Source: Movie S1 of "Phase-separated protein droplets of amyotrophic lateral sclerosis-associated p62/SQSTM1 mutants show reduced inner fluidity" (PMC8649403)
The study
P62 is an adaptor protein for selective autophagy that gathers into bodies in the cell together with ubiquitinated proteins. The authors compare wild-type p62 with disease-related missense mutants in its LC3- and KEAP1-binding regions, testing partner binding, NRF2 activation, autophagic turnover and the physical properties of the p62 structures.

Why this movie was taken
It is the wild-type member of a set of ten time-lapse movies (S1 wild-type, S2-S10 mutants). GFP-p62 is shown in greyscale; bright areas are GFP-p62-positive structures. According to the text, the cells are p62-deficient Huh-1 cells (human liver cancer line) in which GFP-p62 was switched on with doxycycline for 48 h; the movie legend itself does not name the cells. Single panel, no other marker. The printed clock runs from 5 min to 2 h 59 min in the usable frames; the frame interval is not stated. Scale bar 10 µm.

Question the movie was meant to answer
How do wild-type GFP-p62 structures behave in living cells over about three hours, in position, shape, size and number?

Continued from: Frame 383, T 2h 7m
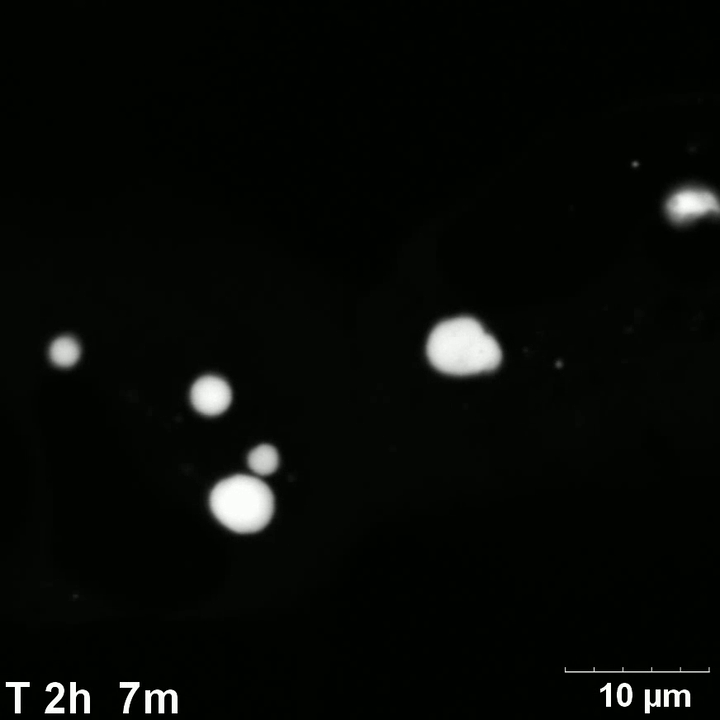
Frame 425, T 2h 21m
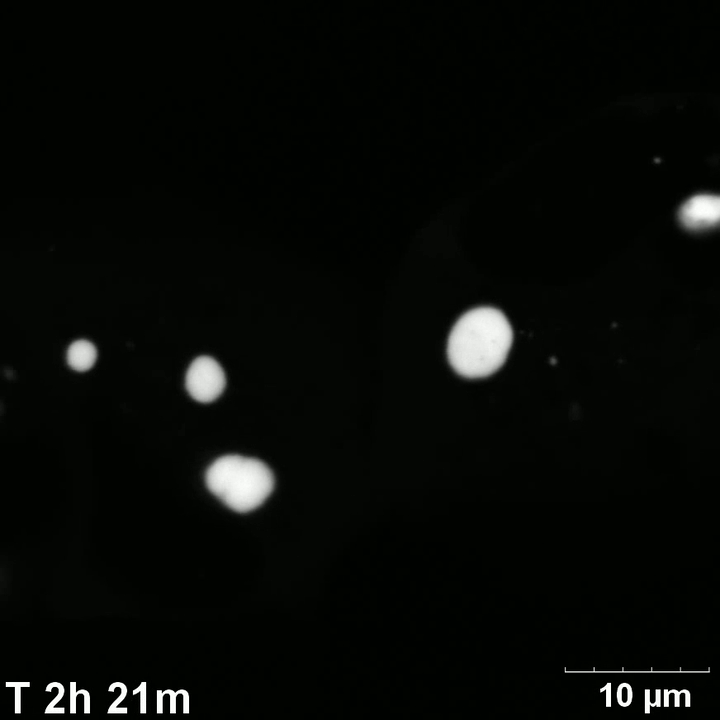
The pooled p62 mass is taking in the 2.2 µm body that had rested against its shoulder, ending the lull in fusion. They touch by 2h10m and share a neck by 2h12m, so a bridge probably opened only after minutes of close apposition. The neck broadens and the smaller lobe brightens to match, as expected if p62 mixes or the lobe rises into focus. By 2h21m only a shallow dip remains there, but a new notch on the opposite flank suggests outside indentation or turning.

The largest body loses its notch by about 2h12m and is nearly round at 2h17m, which weakens my idea of a stiffer lobe and argues against fission. It then stretches along a new axis, fitting moulding by its surroundings. Several tiny dark dots inside it favour small p62-poor inclusions.

The 2.9 µm sphere above the pooled mass becomes an egg about 3.3 µm long with no visible partner, so it is probably being squeezed, although an out-of-plane fusion is possible.

The two cells are also beginning to part: from about 2h14m a slit opens in the faint cytosolic signal along their shared border, so the bodies now ride in cells that are changing shape.

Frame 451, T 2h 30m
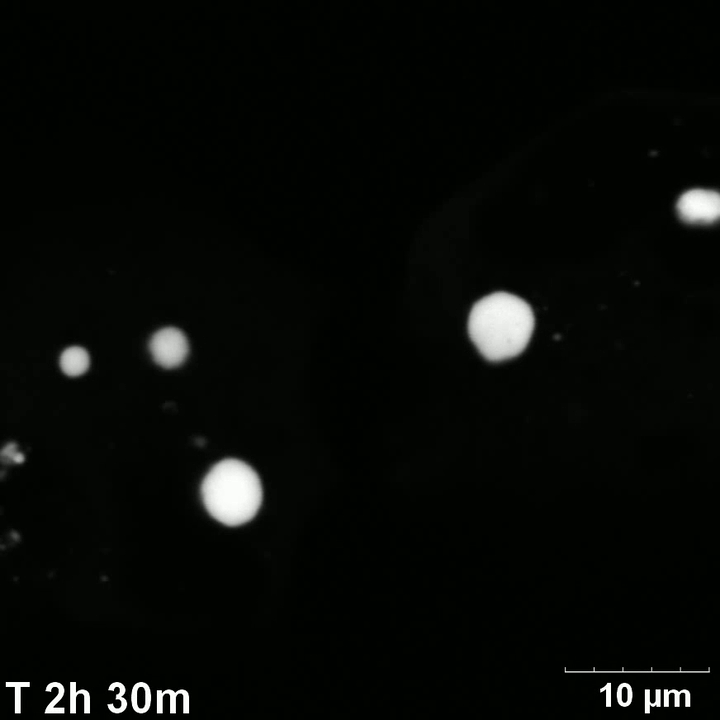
The pooled p62 mass completes its latest fusion. Both notches persist to 2h23m, are shallow by 2h24m and gone by 2h26m, leaving a bright, smooth, mildly oval body about 4.8 by 4.3 µm. The notch I took for indentation or turning may instead have been the other side of the closing neck. From neck to seamless body took roughly 14 minutes, fitting surface tension against slow internal flow.

Meanwhile the two cells pull apart: their shared border becomes a gap as dark as the outside by about 2h29m, and a few micrometres wide at 2h30m. They were separate, so p62 can pool only within each. Retraction is probably the cause; imaging stress cannot be excluded.

The egg-shaped sphere above the pooled mass shifts its long axis, then is nearly round at about 3 µm. This weakens my idea of an out-of-plane fusion and favours squeezing or tilting. It also dims, probably through a focus change, since a neighbouring body stays bright.

The largest body rounds, then squares off again by 2h29m, as if still moulded by its surroundings.

Far from these bodies, a clump of small p62 grains is clear by about 2h26m beside another rounded p62-poor compartment. It stays grainy rather than rounding, so the grains may be tethered to a membrane there, or simply not fused.

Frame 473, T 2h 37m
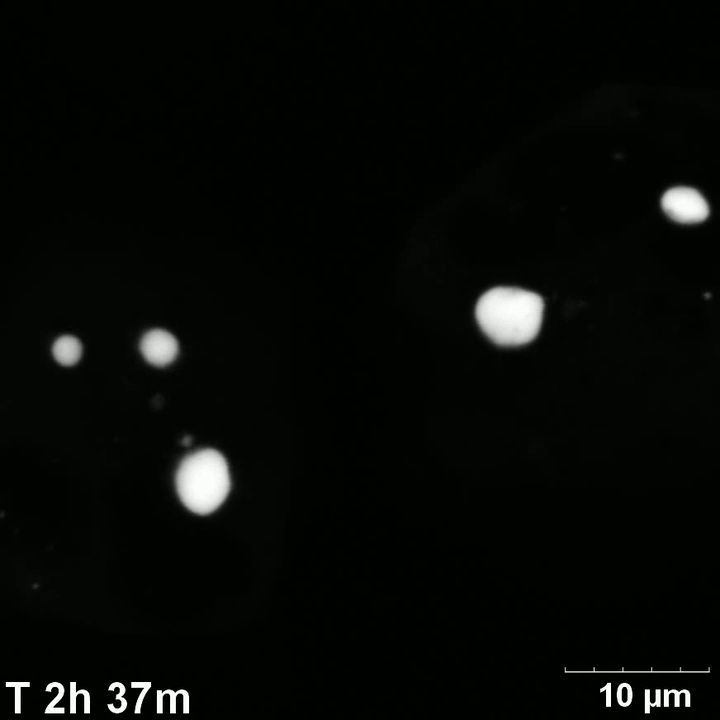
No p62 body clearly fuses in these seven minutes; instead, both large pooled masses are being reshaped while staying whole. The pooled mass keeps its length of about 4.7 µm but narrows from about 4.2 to 3.8 µm, mostly after 2h35m. In the neighbouring cell, the largest body flattens from about 5 to 4.2 µm and gains a corner by 2h37m. Surface tension alone would not do this. The gap between the two cells stays open, several micrometres across in places, and their outlines are drawing in, so the contents of each cell may be shifting and squeezing these soft bodies. Neither visibly sheds material, so the smaller profiles more likely mean turning or bulging in depth than p62 loss.

Near the largest body, what is probably the former crescent comes back fully into view as a smooth oval, about 3.4 by 2.6 µm. Its recovery argues against a fixed, stiff bend, although a tilted cup remains possible.

A speck under 1 µm brightens beside the pooled mass from 2h34m but remains distinct. The two spheres above change brightness in opposite directions, fitting focus changes rather than degradation. The grainy clump leaves view before it can show whether it would round.

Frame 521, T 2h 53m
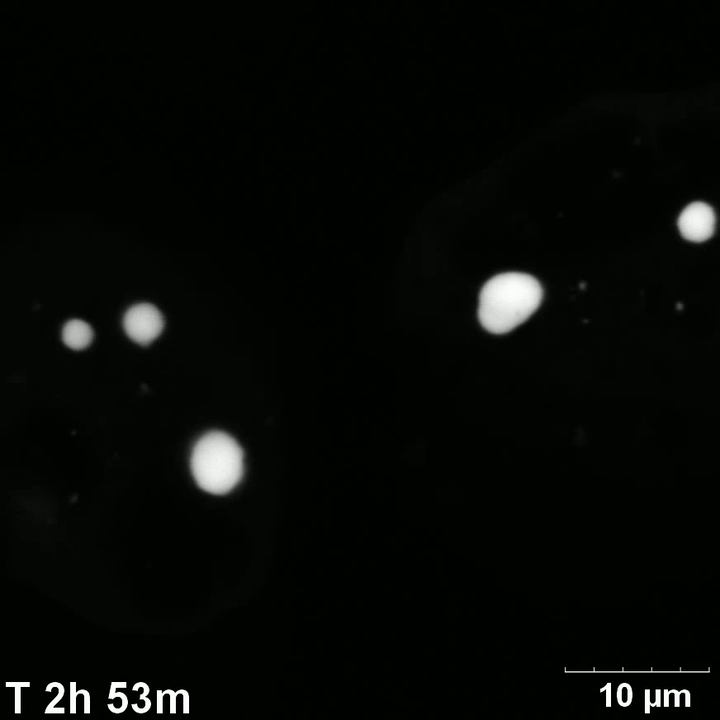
The pooled p62 mass probably takes in the speck beside it: the speck becomes a dim bump on its shoulder by 2h40m and is smoothed away by 2h43m. That speed fits tension acting on a small volume, although slipping behind the mass is possible. The mass itself stays oval.

In the neighbouring cell, the former crescent keeps its oval shape until about 2h45m, then becomes nearly round, about 2.7 µm across, by 2h48-53m. This again favours a soft body relaxing, or an elongated one turned end-on. The largest body loses its corner and stretches to about 5 µm, then tilts into a bean with one flattened side, so moulding by unlabelled surroundings probably continues.

The two spheres dim and recover at different times, which again fits focus changes, not degradation. A faint, roughly 1 µm ring below them at 2h40-43m, later just a speck, may be p62 coating an unlabelled core; autophagic membrane is only a guess.

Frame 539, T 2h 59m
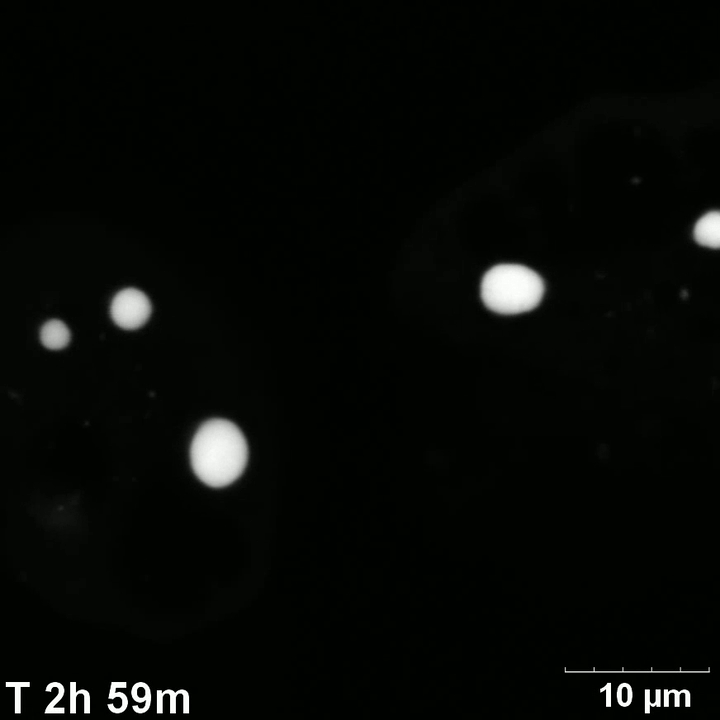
The p62 bodies end the movie rounding rather than fusing, as expected when surface tension acts on soft, viscous droplets. The largest body loses its flattened side, mostly after 2h57m, and becomes a smooth oval about 4.4 by 3.6 µm. The sphere above the pooled mass retracts a small point by about 2h56m, while its neighbour drifts away unfused.

The pooled mass grows in both directions, from about 4.5 by 3.6 to 4.9 by 4.1 µm, with no visible partner. Its widest section has probably moved into focus, since new p62 could hardly add this much in six minutes; this supports reading its earlier narrowing as turning or depth change, not loss.

The two cells are now fully apart, and the one with the pooled mass has a smooth, rounded edge where they used to meet. Over three hours, this cell, which held a dozen or so bodies, has pooled much of its visible p62 into three large ones, mainly through repeated fusion, although some specks may have left focus. Wild-type p62 bodies thus behave like mobile, viscous droplets. Neither fission nor autophagic removal was demonstrated.

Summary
P62 filaments, probably cross-linked by ubiquitinated proteins, pack into dense bodies. Known partners link these to autophagy (LC3) and NRF2 signalling (KEAP1), but neither output is visible here. At 5 min, one cell held a dozen or so bodies and its neighbour held fewer, lying beside p62-poor areas that are probably the nuclei. The bodies met as they drifted, bridged, and rounded up, probably by surface tension working against slow internal flow. Small bodies were absorbed in about 5 min, while those around 2 µm took 10-15 min. From 1h1m, successive fusions in the first cell built a mass that included four large bodies by 1h33m. It took in another between about 2h12m and 2h26m. In the neighbour, the largest body absorbed one companion by 35 min and began fusing with a second around 1h39-1h44m. Clear fusions then became rarer. Large bodies were repeatedly deformed but recovered. From about 2h14m the cells themselves parted, with a clear gap by 2h29m. At 2h59m the first cell's visible p62 lay mainly in three smooth bodies.

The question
Wild-type bodies are mobile, wandering by micrometres. They are soft and mostly round, bending or squaring off and then recovering. They grow mainly by fusion, so their number falls. The movie answers clearly for position, shape and fusion: 1h1m shows a bridged pair, 1h33m the pooled mass, 2h21m a late fusion, and 2h59m the smooth products. It answers only partly for size and number. Bodies move through focus, so some losses or size changes are apparent, and the brightest are saturated. No fission or autophagic removal was shown, but neither is excluded. Liquid-like behaviour is well supported, but the liquid is slow. This movie does not measure exchange; in the paper's wild-type bleaching movie (S11), a spot bleached inside one body filled in within about 3 min, so p62 moves within it. In Huh-1 cells, slow recovery led others to call such bodies gels (PMC7782522). This is one field of induced GFP-p62, in cells that change shape late.

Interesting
1. Contact does not guarantee fusion: some pairs bridge within minutes, while others wait or separate. Bridge opening may be rate-limiting, perhaps set by surface-bound partners. Moderately sure, because depth could mimic contact. Test with fast 3D imaging while changing ubiquitin, KEAP1 or LC3 binding.

2. Large bodies repeatedly depart from spheres and recover, as in the triangle at 1h1m and the recurring crescent. The crescent sits between the probable nucleus and a smaller rounded p62-poor compartment, and its hollow faces that compartment at 57m and again at 1h52m, so a neighbouring organelle probably moulds it; membrane wetting is an alternative. Late reshaping of other bodies overlaps with the cells pulling apart. Fairly sure of the apparent shape changes, less sure of the cause, because turning contributes. Test by 3D imaging with nuclear, organelle and autophagic-membrane markers, and by disrupting microtubules or actin.

3. Dark dots appear in the companion at 1h33m and in the largest body at 2h21m, after the two fused. They could be p62-poor cargo, trapped cytosol or membrane. Low to moderate confidence, because they are tiny and saturation may hide others. Test by unsaturated super-resolution or correlative electron microscopy, with ubiquitin and LC3 labels.

